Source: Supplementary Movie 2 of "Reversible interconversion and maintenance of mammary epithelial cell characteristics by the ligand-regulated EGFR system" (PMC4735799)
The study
The authors grow the human mammary epithelial line MCF10A, which needs EGF receptor signalling to proliferate, in either EGF or amphiregulin (AREG), two ligands of the same receptor, at equal molarity (about 1.8 nM). They compare the cells' shape, movement and markers.

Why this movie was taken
It is part of the basic description of the two cultures; a companion movie shows the other ligand. The cells here are probably the AREG culture (20 ng/mL), at the 4th subculture after the switch. Imaging began the day after plating. It is a single greyscale transmitted-light panel from a Nikon Biostation IM, with no fluorescent markers. The printed clock runs from 0 to 44 h; 133 frames, about 20 min apart. No scale bar is visible in the frames supplied.

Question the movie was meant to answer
How do these cells move, divide and position themselves relative to their neighbours over time?

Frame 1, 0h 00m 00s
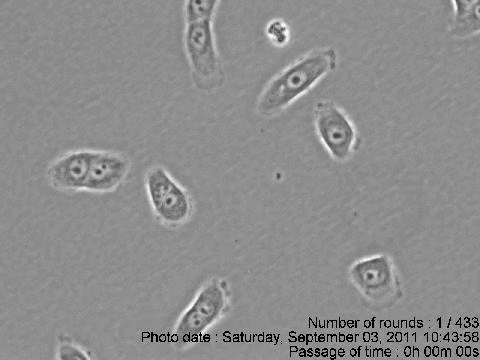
MCF10A cells are non-transformed human mammary epithelial cells that depend on EGF receptor signalling to proliferate. Ligand binding activates the receptor's kinase and, through ERK, PI3K and Rac pathways, drives both cell-cycle entry and actin-based crawling, while E-cadherin can hold neighbours together. In other work, AREG binds the receptor more weakly than EGF and leaves more of it recycling to the surface, so equal molarity need not mean equal signalling. The movie, probably of the AREG culture, asks how such cells move, divide and settle beside one another.

A day after plating, the cells are attached, spread and sparse, with open substrate between most of them. Several are elongated, with a thin, ruffled margin at one end, as expected of polarised crawling cells, although direction needs later frames. Each clear nucleus holds one or more dense nucleoli, typical of cells actively making ribosomes, so these are in interphase. Two cells share a compact outline at the left and another two are joined end to end at the top; they may be sisters that stayed together or cells that met, and one frame cannot tell. The small, refractile round body near the top is probably a dying or detached cell, though a rounded mitotic cell is not excluded.

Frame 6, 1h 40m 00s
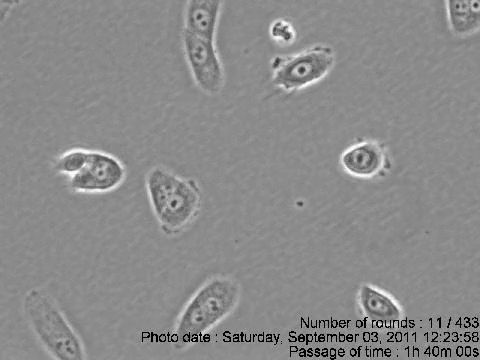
Single cells are crawling with short persistence, while a joined pair makes the first division of the movie. The cell at centre right and the one below it each move away, double back within an hour, then set out again, shuttling roughly a cell length. Neighbouring pairs stay put meanwhile, so this is not stage drift. Their ruffled margins change sides as they reverse, probably because Rac-driven actin protrusion collapses at one edge and restarts at another. On its return the centre-right cell comes close to the elongated cell and withdraws; contact inhibition is possible, but the lone cell below reverses too, so contact is not required.

The left pair holds its shape for an hour. At 1h 20m one member has rounded and its nucleus with nucleoli has gone, and by 1h 40m it is two small, thick bodies pressed against the partner, whose nucleus is still intact. This is mitosis and cytokinesis completed in contact with a neighbour, so adhesion survives the rounding. The top pair also remains together, undivided.

The refractile body has not changed, making mitosis less likely and a dying cell more likely.

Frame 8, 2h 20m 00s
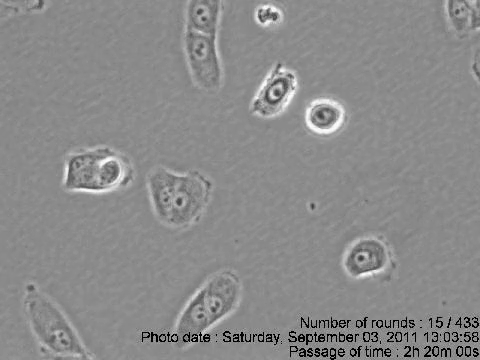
The lone cells keep remodelling, while the left pair's second member follows the first into mitosis. The centre-right cell reverses again: its ruffles, previously on its far side, are replaced by a thin protrusion reaching toward the elongated cell, and the body follows within 20 minutes. It then loses the protrusion and rounds up beside that neighbour. Its nucleolus remains visible, so mitosis is not yet established; this is contraction with weakened adhesion or early mitotic rounding. The elongated cell stretches, then shortens and thickens as the other approaches. A gap still separates them, so neither firm contact nor contact inhibition is shown. The lower lone cell advances about a cell length before its ruffles shift sideways.

In the left pair, the partner is spherical at 2h 00m, its nucleus replaced by a dark ring, probably condensed chromosomes. At 2h 20m it is still thick behind a bright crescent, probably dividing or just divided, while the first two daughters spread beside it. The two mitoses are under an hour apart, which would fit sisters sharing cell-cycle timing, though one pair cannot prove it. The pair next to them stays joined while one margin spreads outward.

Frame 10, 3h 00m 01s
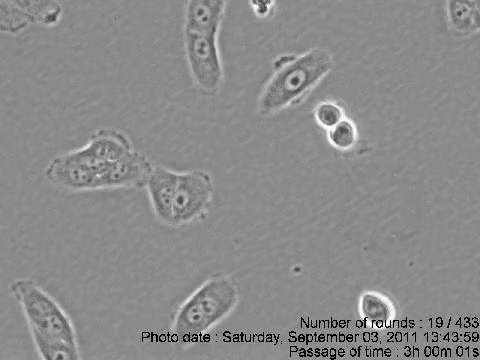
The rounded centre-right cell divides, the third division of the movie. Its nucleolus has disappeared by 2h 40m, when it is almost spherical, and by 3h 00m it is two small, rounded daughters pressed together. The rounding was therefore mitotic. Cortical actomyosin tension and loosened adhesion give the spindle room, and a contractile ring then pinches the cell in two. The receptor signal that committed it to the cycle probably came many hours earlier. Neither daughter has respread yet.

The elongated neighbour stretches with ruffles at both ends, then broadens and ruffles along its sides, so its protrusions redistribute without much travel.

The left pair has become four cells. Its rounded body respreads, and four nuclei with small, newly re-formed nucleoli lie side by side by 3h 00m, so both members have divided and all the daughters have stayed together. One of them reaches the adjacent pair, and their margins now appear to touch. The lower lone cell keeps migrating away, more contracted.

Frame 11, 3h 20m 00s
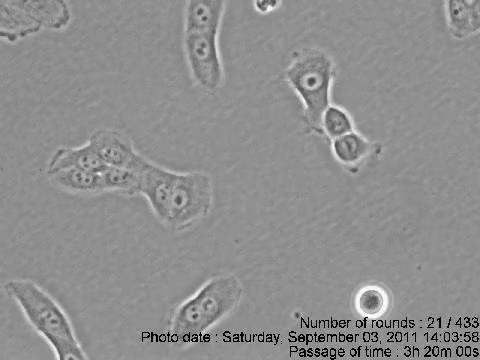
The lower lone cell has probably entered mitosis. The drop-shaped body of 20 minutes ago is now a near-perfect sphere with a strong halo and a dense centre without a distinct nucleus, so its last contraction, at the end of its migration, was probably early mitotic rounding. Detachment or death could also round it, and only division will settle this.

The new daughters are leaving mitosis and re-adhering while still joined. The outer one pushes short protrusions onto open substrate and the inner one stays compact, as expected when cortical tension falls and actin protrusion resumes. Their elongated neighbour has swung round, its narrow end reaching the inner daughter and its broad end facing away. They now appear to touch, and the neighbour does not visibly recoil.

The four cells born from the left pair flatten further, and their margin is now continuous with the adjacent pair. Contact has probably become adhesion, making a cluster of about six cells.

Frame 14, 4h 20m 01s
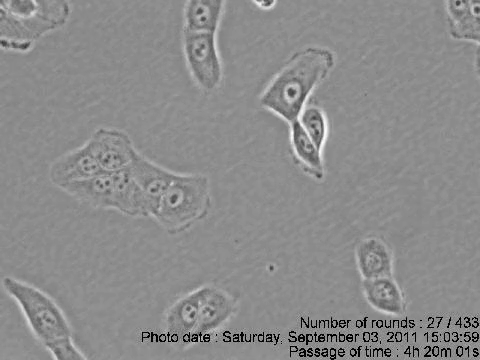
The lower sphere was indeed a mitotic cell: by 3h 40m it has become two daughters joined by a narrow neck, and cytokinesis has followed rounding within 20 minutes. By 4h 00m nuclei with nucleoli have re-formed, and the upper daughter pushes a broad lamellipodium away from its sister. By 4h 20m both have flattened and the neck has widened into a flat contact, probably as cadherin adhesion replaces the cleavage furrow. All four divisions so far leave sisters together, which makes sisterhood a plausible origin for the original pairs.

The centre-right daughters stay linked to their elongated neighbour while all three move, so that contact bears load. They form a chain, polarise outward, then fold side by side within 20 minutes. The neighbour ruffles mainly on its free edges, as expected if contact locally suppresses Rac-driven protrusion.

The six-cell cluster spreads thinner and fills its concave lower edge without travelling, so contact there is stable.

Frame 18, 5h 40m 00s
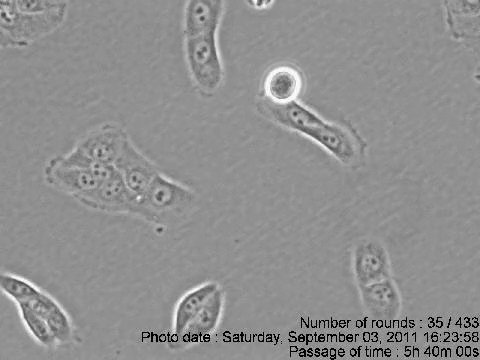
Cells that are joined also go on dividing. At the lower left, two attached cells retract and round by 4h 40m. The upper one has split by 5h 00m and the lower sphere by 5h 20m, and by 5h 40m the daughters have flattened into one joined group, apparently of four. Dividing within about 20 minutes of each other suggests they were sisters still sharing cell-cycle timing, though chance is possible.

The elongated neighbour of the first daughters, spread with a clear nucleolus at 5h 20m, is a sphere without a distinct nucleus at 5h 40m. It has probably entered mitosis, yet still touches a daughter, so rounding need not break contact. That daughter had pushed a broad lamellipodium onto free substrate while its sister stretched away, ruffling at the tip. The sisters then swing into line without parting, probably pivoting on their adhesion.

The lower-right sisters remain joined two hours after dividing. The six-cell cluster holds together, although its end cell narrows.

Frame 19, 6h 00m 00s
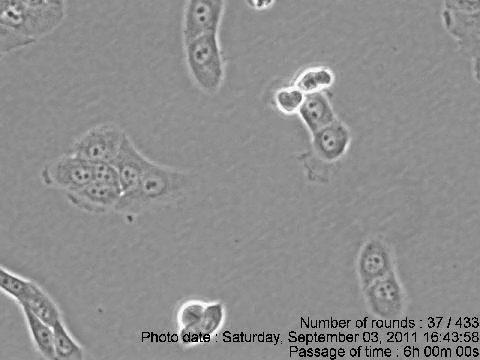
The elongated neighbour was in mitosis, as suspected: within 20 minutes its sphere has become two small, thick daughters, still touching each other and the inner older sister. Cytokinesis has again passed without contact being lost, so one touching group now has four cells. One new daughter looks two-lobed, probably from uneven cortical contraction as it leaves mitosis; an abnormal division can be excluded only once nuclei re-form.

The older sisters shorten and swing to a steeper line. The outer one thickens around its nucleus and extends a thin lamellipodium onto free substrate, a new protrusive side well away from the dividing cells.

The lower-left group stretches into a narrow chain showing four nuclei, supporting that count, and its cells slide rather than separate. The bottom pair has contracted into a thick, bright mass, and one member is round with a dark bar in place of its nucleus, probably a metaphase plate, so mitosis is starting there too. The six-cell cluster keeps its contacts while the end cell that had narrowed fans out a broad, thin margin, so that narrowing was transient.

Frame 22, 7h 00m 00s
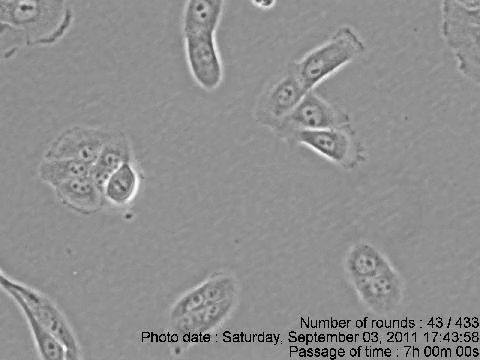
Mitosis continues inside the groups, and cells round up without leaving their neighbours. The end cell of the six-cell cluster is still spread at 6h 40m, with a straight border against the cells beside it. By 7h 00m it has drawn in its fan and become thick, its nucleus replaced by a dark central bar, probably chromosomes on a metaphase plate. It stays pressed against the cluster, so rounding strips its substrate contact more than its cell contact.

The bottom pair's contraction was mitotic: two rounded bodies lie beside a third at 6h 20m, and the flattened group shows about four nuclei by 7h 00m. Both members probably divided nearly together, as in the lower-left group.

The centre-right daughters respread within 20 minutes, each with one nucleus, making the abnormal division I raised unlikely. One elongates outward behind a ruffled tip, while the outer older sister moves its lamellipodium to the opposite side. All four cells stay linked, their protrusions mostly facing free substrate.

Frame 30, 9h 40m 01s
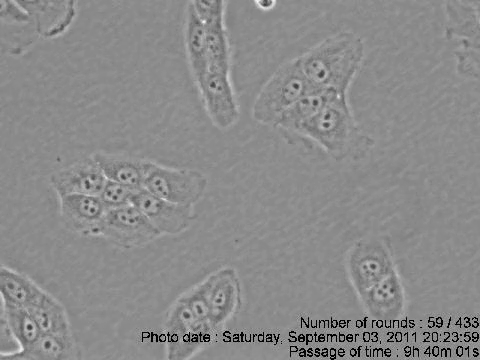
Successive divisions are building small epithelial islands, because daughters re-adhere to their neighbours instead of dispersing. The metaphase cell of the six-cell cluster divides by 7h 20m, leaving one thick, round daughter and one dark, wedge-shaped daughter. By 8h 00m both have flattened and re-formed nuclei, bringing the cluster to seven. They share a straight border and spread onto free substrate, lengthening the island on their side. One draws out a pointed tip by 8h 40m, then broadens again, so its protrusion is still transient.

The top pair divides in turn. Its lower cell retracts and shows two separated chromosome bars at 7h 20m, and another cell above rounds at 8h 00m and has split by 8h 20m. The daughters respread as a file of about four, the lowest pushing a ruffled tip onto open substrate.

The centre-right four fold from a branched chain into a flat, compact sheet, and the lower-left chain widens into a four-cell patch. Cadherin adhesion and cell spreading probably drive both changes. The lower-right sisters remain joined about six hours after dividing.

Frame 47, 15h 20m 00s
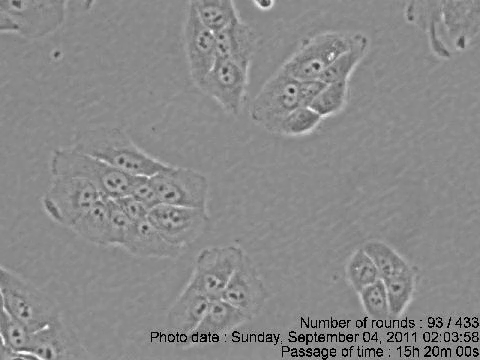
The islands are growing from within by near-synchronous divisions. In the seven-cell island, every nucleus is intact at 12h 40m. An edge cell holds a metaphase plate at 13h 00m, and by 13h 20m it has become thick daughters, a second edge cell has rounded and an inner cell shows parallel chromosome bars. About ten nuclei follow by 14h 20m, so three cells have divided. The daughters flatten between their neighbours, smaller and closer-packed inside while edge cells stay broad.

Sisters keep similar time. The lower-right pair, born at about 3h 40m, is spread at 13h 20m; one has split by 14h 00m and the other by 14h 40m, so four cells fit together by 15h 20m after a cycle of roughly 10 to 11 hours. The centre-right sisters born at 3h 00m are both in mitosis at 14h 40m and have divided within about 20 minutes of each other, giving six cells and a cycle near 12 hours. This is strong proliferative drive.

The bottom and top files widen into patches without clear division, so spreading and rearrangement also shape islands.

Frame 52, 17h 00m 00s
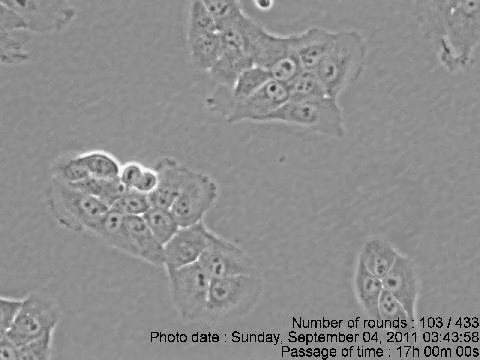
The islands now grow by fusing as well as by dividing. The tip of the top file and a lamellipodium from the centre-right group have joined by 15h 40m. Within an hour and a half the two form a continuous sheet whose notch is filled with spread cells. The left island and the bottom patch meet over the same 20 minutes, and their first narrow bridge becomes a broad cell-cell border by 17h 00m. Neither meeting makes the cells retreat, so unrelated margins adhere much as sisters do, probably through cadherin junctions while Rac-driven protrusion subsides at the contact.

Three cells of the left island divide in turn without leaving it. The first shows a metaphase plate at 16h 00m and is two daughters by 16h 20m. A second, in metaphase then, splits by 16h 40m; a third rounds up and is a tight pair by 17h 00m. In the former top file, one cell holds chromosome bars at 16h 20m and is two daughters at 16h 40m, when its neighbour at the junction also rounds. These cells descend from the divisions at 7h 20m to 8h 20m, so some cycles last only about 9 hours. Fusion therefore has not stopped proliferation. The lower-right four remain isolated and compact.

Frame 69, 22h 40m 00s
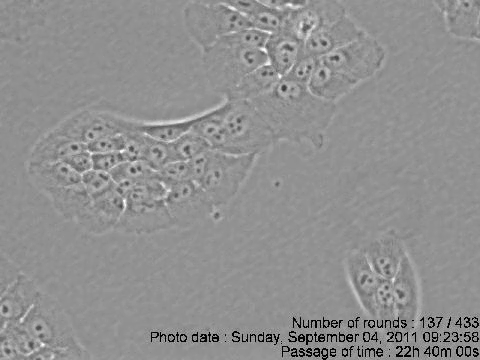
The islands are now behaving as cohesive sheets that change shape and merge. Between 18h and 19h the bottom patch, until then a tail on the left island, is drawn into its body, and an oval sheet replaces the L-shape, probably through cell rearrangement and shared contractile tension. Two of its edge cells round at 18h 40m, and another lower cell rounds and divides at 20h 00m to 20h 20m; each time the sheet soon flattens again.

The left and upper islands come within a narrow gap at about 19h, draw apart, then join through a thin tip at 21h 40m and share a broad bridge by 22h 40m. Their concave upper margin becomes smooth and thick, suggesting a tensioned actomyosin cable, while free edges elsewhere stay thin and spread. Cells at the left become small and polygonal, as expected of crowding.

The refractile, probably dead body that had floated near the upper island since the start touches its margin at 17h 40m, beside cells that are in mitosis at 18h 00m. From 18h 40m a bright-rimmed body with a similar lobed, dark centre lies among the cells, so the sheet has probably engulfed or overgrown it. Mouse mammary epithelial cells ingest dying cells in culture (PMC3022573). The lower-right four show no division.

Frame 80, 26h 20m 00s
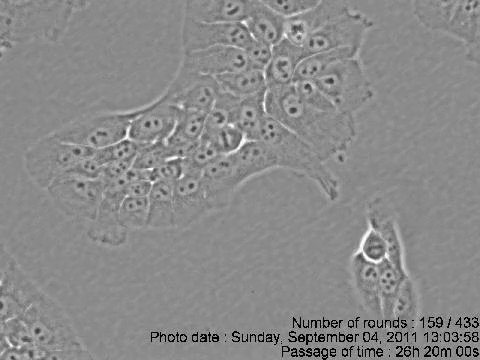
The two islands have become one broad sheet while cells inside it keep dividing. Their narrow bridge widens to several cells across, and its upper notch fills. The thick margin there thins and moves forward as cells flatten behind it, so any actomyosin cable I inferred was temporary; cable contraction, spreading or both could have closed the notch.

Crowding has not stopped the cycle. One cell within the left part is spherical with condensed chromosomes at 24h 00m and the region is flat by 24h 40m; a second shows chromosome bars at 25h 00m, a third at 26h 20m, its two parallel bars suggesting anaphase.

The lower-right island gains a fifth cell: its right-hand member thickens at 24h 00m and is two daughters, each with a dark chromosome bar, at 24h 20m. Another is now rounded with a dark plate, probably metaphase. Born between about 14h 00m and 14h 40m, the first took roughly 10 hours to divide again and the second about 12, so their early synchrony is loosening.

One edge cell of the sheet draws out a ruffled tip toward that island, beside a newly concave, smooth margin, probably under tension. They have not touched.

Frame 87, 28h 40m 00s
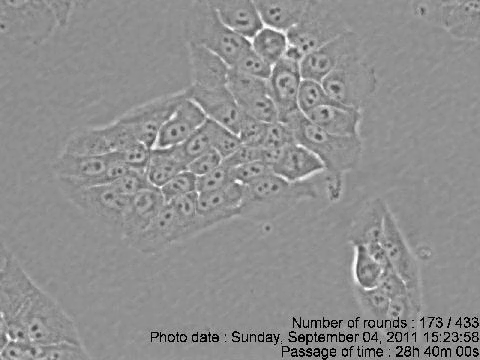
Cells on the sheet's free edge divide without leaving it, and the sheet rounds into a more compact shape. On the upper margin one cell shows a metaphase plate at 28h 00m, while the left-tip cell has retracted to a thick point. Both are daughter pairs by 28h 20m and flat by 28h 40m. The central anaphase cell is flat by 26h 40m, and another inner cell holds a metaphase plate at 27h 40m and has divided by 28h 00m.

Cells spread across the concave lower margin while the left end draws in about a cell length, as expected if adhesions share contractile tension across the sheet. The ruffled tip has shortened and still has not met the small island.

That island's metaphase cell divides, a lower cell rounds at 27h 00m and divides by 27h 40m, and about seven cells are flat by 28h 00m. The eighth share of the lineage is still to come: the last undivided member is thick at 28h 40m and is probably entering mitosis. The four cells born at about 14h 00m to 14h 40m have thus spread out in timing, with cycles of about 10 to 14 hours.

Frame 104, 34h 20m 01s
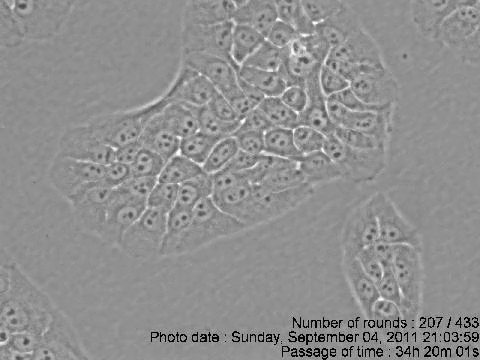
The sheet becomes more tightly packed while its outer cells claim more substrate, and divisions feed both. Two neighbours on the lower-left margin hold chromosome bars together at 29h 20m. Near the right edge one cell is in metaphase at 30h 00m and another has separating bars at 32h 00m; each is two daughters 20 minutes later. The right margin draws in around the second, then respreads, ending about half a cell length farther out. Near the lower margin a cell rounded at 31h 00m is two pressed daughters at 31h 20m. Inside, nuclei lie closer together and borders become more continuous and polygonal.

The upper notch becomes a smooth arc, thick from about 30h 40m and still so at 34h 20m without filling. A tensioned actomyosin cable may therefore hold a stable curve instead of closing it.

The bright-rimmed body lies against one nucleus until about 29h 20m, then against a larger neighbouring nucleus from 30h, so it has probably shifted between or over cells.

The small island's last undivided member divides at 29h 00m: one founder cell has made eight. The sheet probes toward them at 33h 20m and draws back at 33h 40m, as an edge cell near that corner rounds and divides; a narrow gap remains.

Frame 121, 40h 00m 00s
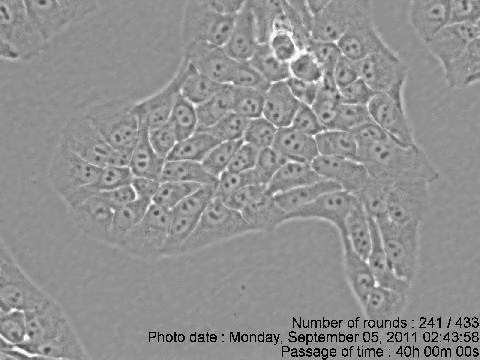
The sheet and the small island, separate until now, fuse into one epithelium. By 35h 00m the sheet's lower corner and the island's tip are joined through a narrow neck, without recoil. By 36h 20m a cell at that corner pushes a long, ruffled protrusion past the island onto free substrate, so contact has not stopped protrusion on its open side. The narrow junction becomes several cells wide by 40h 00m. The island's cells stretch into spindles along the bridge, and smooth concave margins form on both sides, probably under tension shared through new cadherin adhesions.

Division continues at the edge and in the crowded interior. A cell on the lower margin thickens at 35h 40m and is two daughters at 36h 00m. Two cells toward the left end are rounded at 38h 00m, one with chromosome bars, and that region is flat by 39h 00m. In the upper sheet, the large cell beside the bright-rimmed body is round at 39h 00m, still round at 39h 40m and two daughters at 40h 00m, a slower mitosis than most here. Contact with the probable debris therefore did not kill it or block its division.

The upper notch has partly filled and its thick rim has thinned, so the arc was not as stable as I suggested.

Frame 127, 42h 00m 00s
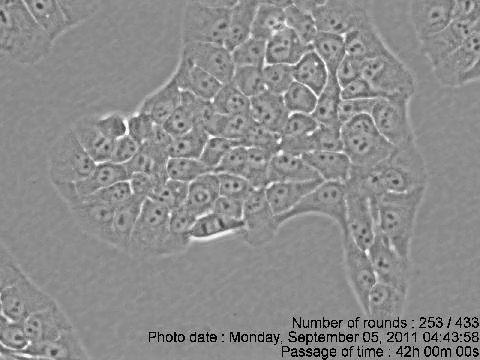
The crowded sheet keeps dividing, both inside and on its free margins. The two rounded daughters in the upper sheet flatten by 40h 20m. At 40h 40m two compact dark chromosome masses lie just beside them, probably a neighbouring cell in late mitosis, and that area is flat by 41h 00m.

Two edge cells, both spread at 41h 20m, are thick by 41h 40m. By 42h 00m the one on the upper-left margin is probably two dark daughters, while the lower one holds two separated bars, suggesting anaphase. Its bars separate along the margin, so both daughters should inherit free edge. As it rounds, its thin margin draws in locally, but side contacts hold, probably through cadherin junctions.

Interior cells shift against one another without opening gaps, and the bridge to the former small island remains intact. Bright granular material persists beside the earlier daughters, so division did not clear the bright-rimmed body, probably the remnant of the dead cell the sheet took in or covered; a vacuole cannot be excluded.

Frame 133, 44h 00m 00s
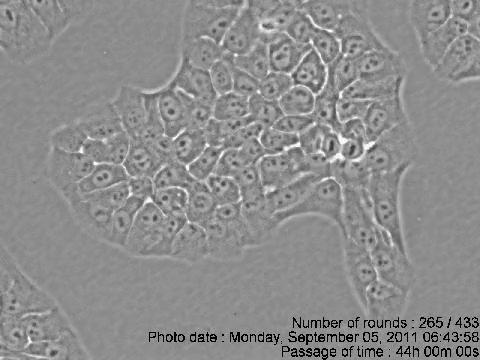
The fused sheet ends the movie still dividing and reshaping its free edges. Both marginal mitoses finish by 42h 20m: their daughters flatten into the border, and the lower margin spreads outward until its residual thick rim is gone. On the upper margin a cell rounds with a chromosome bar at 42h 40m, and the area is flat again by 43h 20m. At the left end, another edge cell thickens with dark chromosome bars at 43h 20m, becomes two round daughters at 43h 40m and is largely respread by 44h. Near the right side, a cell still spread at 43h 40m is now two thick bodies with parallel chromosome bars across a bright cleft, probably telophase.

Cells left of the upper notch push outward, making it a tighter, thick-rimmed arc, while the right margin draws in and turns concave between anchored corners. Protrusion and contractile tension thus probably act on different edges of one adherent sheet. The bridge holds and the bright-rimmed body persists. Proliferative signalling evidently remains sufficient despite crowding, although this movie alone cannot attribute that to AREG.

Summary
MCF10A cells turn EGF receptor signalling into proliferation and actin-driven movement, while adhesion, probably through E-cadherin, keeps daughters and neighbours together. At 0h they are sparse singles or pairs. Until about 3h the lone cells shuttle about a cell length and reverse. Division starts early: both members of the left pair divide between 1h 20m and 2h 40m, and two lone cells by 3h 00m and 3h 40m, and the daughters stay joined. By 9h 40m repeated divisions, with respreading and sliding between neighbours, have made small flat islands. Islands adhere on meeting: the left and bottom ones, and the centre-right and top ones, by 15h 40m, and these two larger islands at 21h 40m, after a close approach at about 19h that did not hold. The lower-right island, eight cells grown from one by 29h, joins by 35h 00m. Mitotic cells round and respread within the layer, usually within an hour. By 44h several dozen cells form one sheet, polygonal and crowded inside, broader at many edges, with some concave margins probably under tension. Division continues to the end, so crowding has not stopped the cycle.

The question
The movie answers this clearly for one culture. Lone cells crawl with short persistence (0h to 3h 20m). After contact, cells mostly move as a group, sliding and rearranging without dispersing (4h 20m, 9h 40m). They divide inside islands and at margins, and daughters stay beside their neighbours (1h 40m, 28h 20m, 42h 00m). Separate islands become one epithelium (17h 00m, 22h 40m, 40h 00m). The companion movie looks different: its cells stay more scattered and spindle-shaped, and daughters can stretch apart within an hour, linked by thin processes. Its field also started with more cells, so the two are not matched for density. The supplement counts more clustering in its A-cells (216 nuclei in 87 clusters) than in its E-cells (241 in 205), so this cohesive movie fits the AREG culture, although neither file names its ligand. Without markers, the adhesion and signalling mechanisms remain inferred.

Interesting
1. Sisters often divide nearly together. The centre-right sisters, born at 3h 00m, divide within about 20 minutes of each other near 15h; the lower-right pair, born at 3h 40m, at 14h 00m and 14h 40m. Its four daughters then spread over 24h 20m to 29h 00m. Cycles run from about 9 to 14 hours. Sisters may inherit similar levels of ERK activity or cyclin D. Confidence is moderate, as lineages are few. Test: track lineages with ERK and CDK2 reporters, comparing sisters with unrelated neighbours.

2. Smooth, concave margins coexist with thin, spreading ones on the same sheet, and the upper notch fills, thins and re-forms (22h 40m–44h). Actomyosin cables may span between anchored corners. The shapes are certain, the cables a guess. Test: image myosin II and actin, cut the rim by laser, or inhibit ROCK.

3. The refractile, probably dead body present from 0h touches the upper island at 17h 40m, and a bright-rimmed body of similar shape lies in the sheet from 18h 40m to 44h, moving from one nucleus to another and persisting while its neighbour divides. The cells have probably engulfed or overgrown it; mouse mammary epithelium can ingest dying cells (PMC3022573). The identity is likely, internalisation unproven. Test: use membrane and nuclear labels, LysoTracker and confocal sections.

